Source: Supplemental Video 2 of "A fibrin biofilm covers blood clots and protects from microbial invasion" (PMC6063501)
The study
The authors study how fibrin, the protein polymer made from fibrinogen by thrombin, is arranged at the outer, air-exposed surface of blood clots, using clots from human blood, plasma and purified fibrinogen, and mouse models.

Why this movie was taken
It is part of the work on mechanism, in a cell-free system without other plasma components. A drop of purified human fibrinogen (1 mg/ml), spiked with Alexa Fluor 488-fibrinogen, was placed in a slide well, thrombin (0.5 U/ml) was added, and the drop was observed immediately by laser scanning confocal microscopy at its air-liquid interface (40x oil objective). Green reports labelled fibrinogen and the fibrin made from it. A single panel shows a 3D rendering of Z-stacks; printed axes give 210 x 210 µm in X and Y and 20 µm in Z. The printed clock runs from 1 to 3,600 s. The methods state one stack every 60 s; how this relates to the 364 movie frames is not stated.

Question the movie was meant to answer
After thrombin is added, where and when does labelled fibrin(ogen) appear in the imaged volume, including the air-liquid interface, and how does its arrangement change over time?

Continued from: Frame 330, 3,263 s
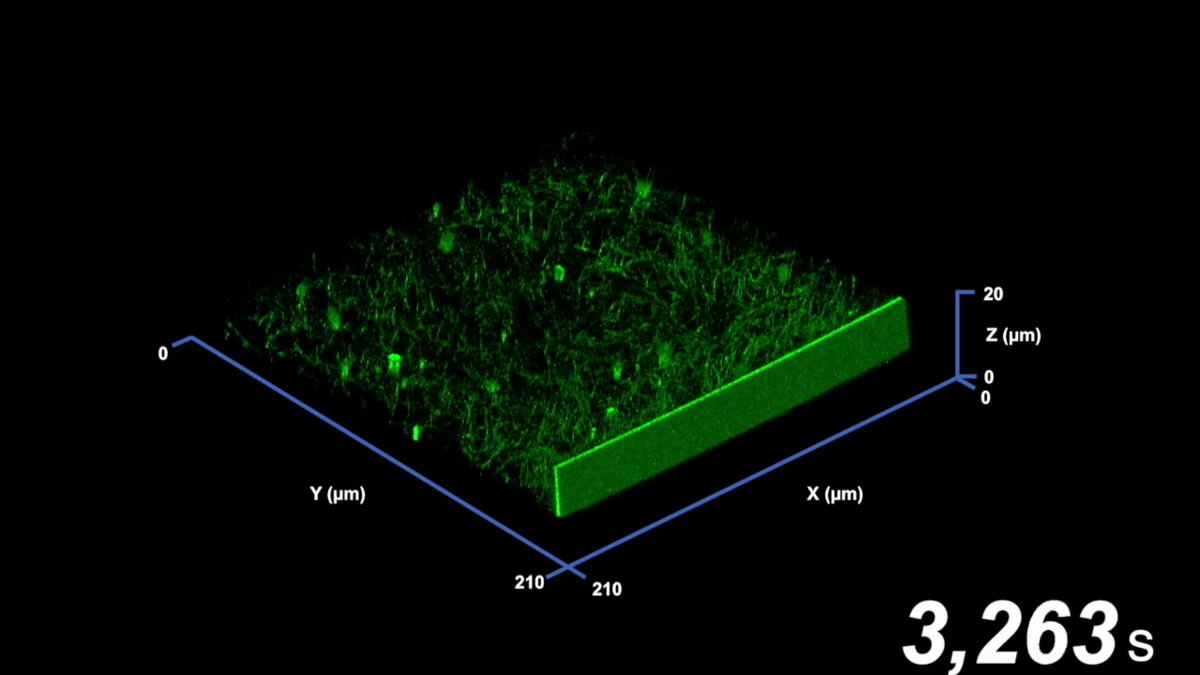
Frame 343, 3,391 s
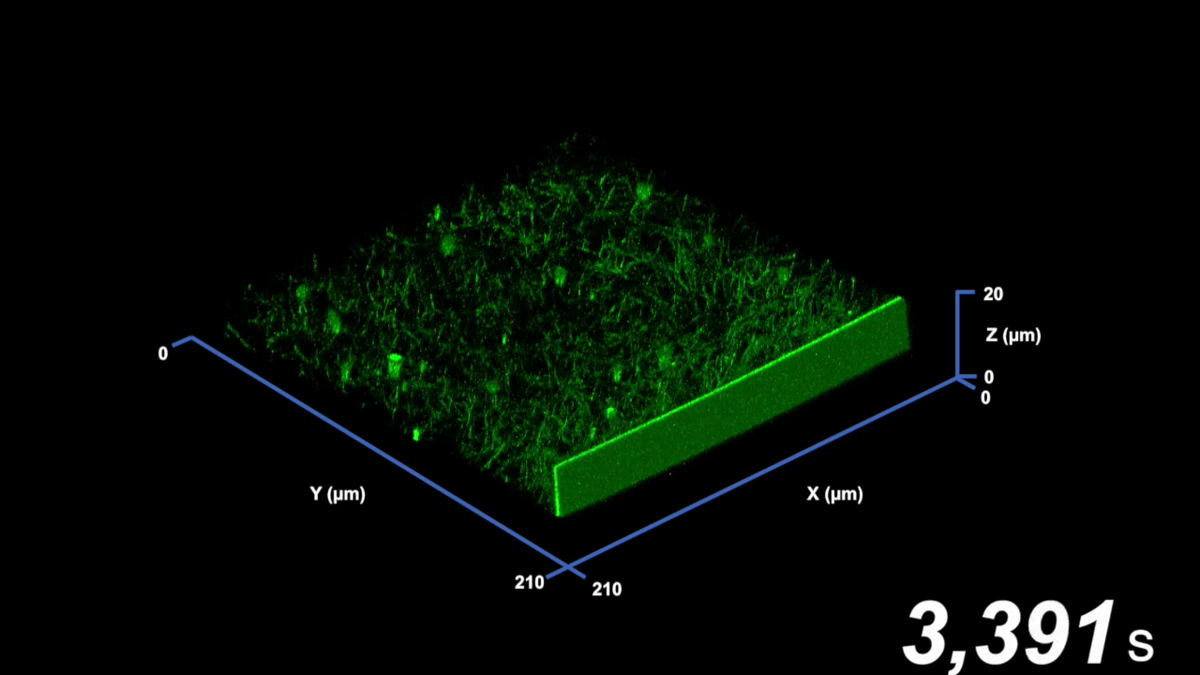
Fibrin's mesh remains set, with only slight thickening over the single new stack (by about 3,332 s): strands cover about three quarters of the view just behind the side sheet and 28% farther in, barely more than before. The aggregates keep their arrangement. Read as depth, most shift about 0.2-0.7 µm with almost no sideways movement, and material beside the sheet moves least. Slow compaction of a gel held by the sheet would fit, although focus drift could contribute.

The brightest lateral aggregate lengthens again beneath a flat, rim-like top, which supports a body cut by the volume's upper limit and gradually entering it. The compact aggregate in the far half loses its boxy top and dims, as it might once fully inside the volume; bleaching could add to the dimming.

Strands near the far corner remain visible, and dark gaps persist farther in, so the mesh stays open. The continuous sheet keeps its bright rim, very roughly 2-3 µm wide. Sheet and mesh are therefore both still present, and both are now changing slowly.

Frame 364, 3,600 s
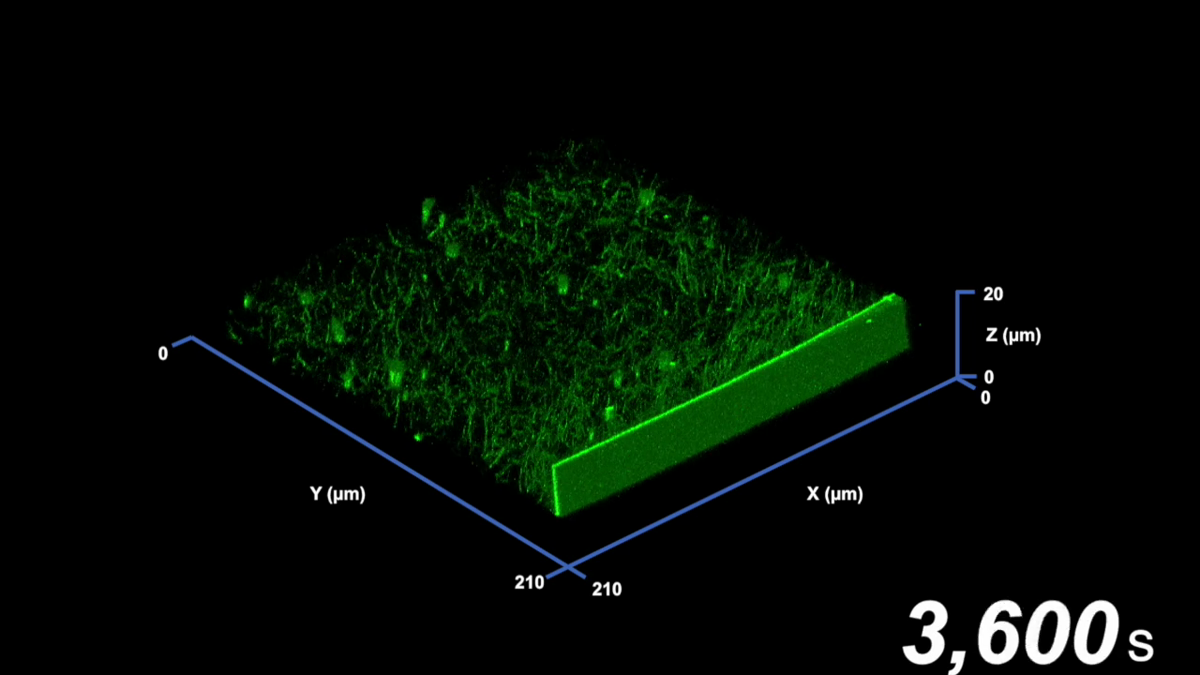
Fibrin ends the hour as a continuous sheet on one side with a set, open mesh behind it. Strands cover about 80% of the view just behind the sheet and 30% farther in, only slightly more than at 3,391 s. The sheet's bright rim is now very roughly 3 µm wide and broadens at the far upper corner, so surface fibrin has probably thickened toward the mesh.

Over three new stacks (by about 3,431, 3,491 and 3,570 s), the aggregates keep their arrangement and shift roughly 0.5-1.5 µm in depth, least beside the sheet, with a slight sideways shift in the far half. The brightest lateral aggregate loses its flat, rim-like top, and a tall new one emerges beside an older aggregate at the far lateral edge. Both fit bodies entering across the volume's upper limit, so labelled material extends beyond it.

Several long strands in the far half become less distinct, probably by changing depth or bleaching. Slow loss of soluble precursor to fibres, plus compaction, could explain this late phase. The interface carries no marker of its own, but the sheet's position, continuity and early appearance make it the likely air-facing film. The movie does not show whether strands are physically joined to it.

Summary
Thrombin cuts fibrinogen to fibrin monomers, which, from other work, stack into protofibrils, bundle and branch into a gel. Here the drop begins almost dark, with a few bright aggregates. Labelled fibrin(ogen) first collects in a flat layer on one side of the volume: puncta by about 140 s, a continuous sheet by about 695 s, then a further rise of some 60% until it is evenly bright by about 1,670 s. Meanwhile aggregates in the liquid behind it keep drifting, often together, so nothing anchors them. Isolated threads appear at about 1,320-1,600 s and fade. Fine strands spread from about 1,740-1,815 s and persist by 2,083 s, always densest just behind the sheet, as the aggregates slow. By 2,221 s most aggregates keep their arrangement, and by 2,678 s an open mesh spans much of the volume. From about 2,083 s a bright rim marks the sheet's edge and widens to very roughly 3 µm by 3,600 s. Fibrin therefore appears to build first a surface sheet and then a mesh behind it.

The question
The movie largely answers this. Labelled protein appears first as a continuous sheet on one side (139-695 s), and only later as strands in the volume (from about 1,740-1,815 s) and a dense open mesh (2,678-3,600 s). The sheet is probably the air-liquid interface. The neighbouring exposed side stays dark while the sheet forms, which argues against a simple cut through diffuse protein. In companion lysis movies of the same study a sheet in this position, with a mesh behind it, tears and dissolves under fibrinolysis, so it is not a rendering edge. The interface is not separately marked, and the label does not separate adsorbed fibrinogen from fibrin, so the sheet's composition early on stays open.

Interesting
1. The surface sheet is continuous about 1,000 s before widespread strands are seen. Adsorption may concentrate fibrin(ogen) at air so that it assembles there first; early bulk fibrin too thin to resolve could also exist. The order of visible events is clear, its cause is not. Repeat without thrombin, under oil instead of air, and with a fibrin-specific label.

2. Strands are denser near the sheet (about 42% against 13% coverage at 2,638 s; 80% against 30% at 3,541 s). The sheet may seed or feed the mesh, though viewing angle could exaggerate the gradient. Confidence is moderate. Measure density in raw sections against distance from a marked interface.

3. After about 2,221 s the set mesh shifts slowly, without cells to contract it, and material beside the sheet moves only about half as far as material somewhat farther in. Compaction of a gel held by the sheet could do this; focus drift alone should move all alike. The gradient is measured, the depth reading is less certain. Track inert beads at several distances, in saturated humidity, with glass-fixed references.

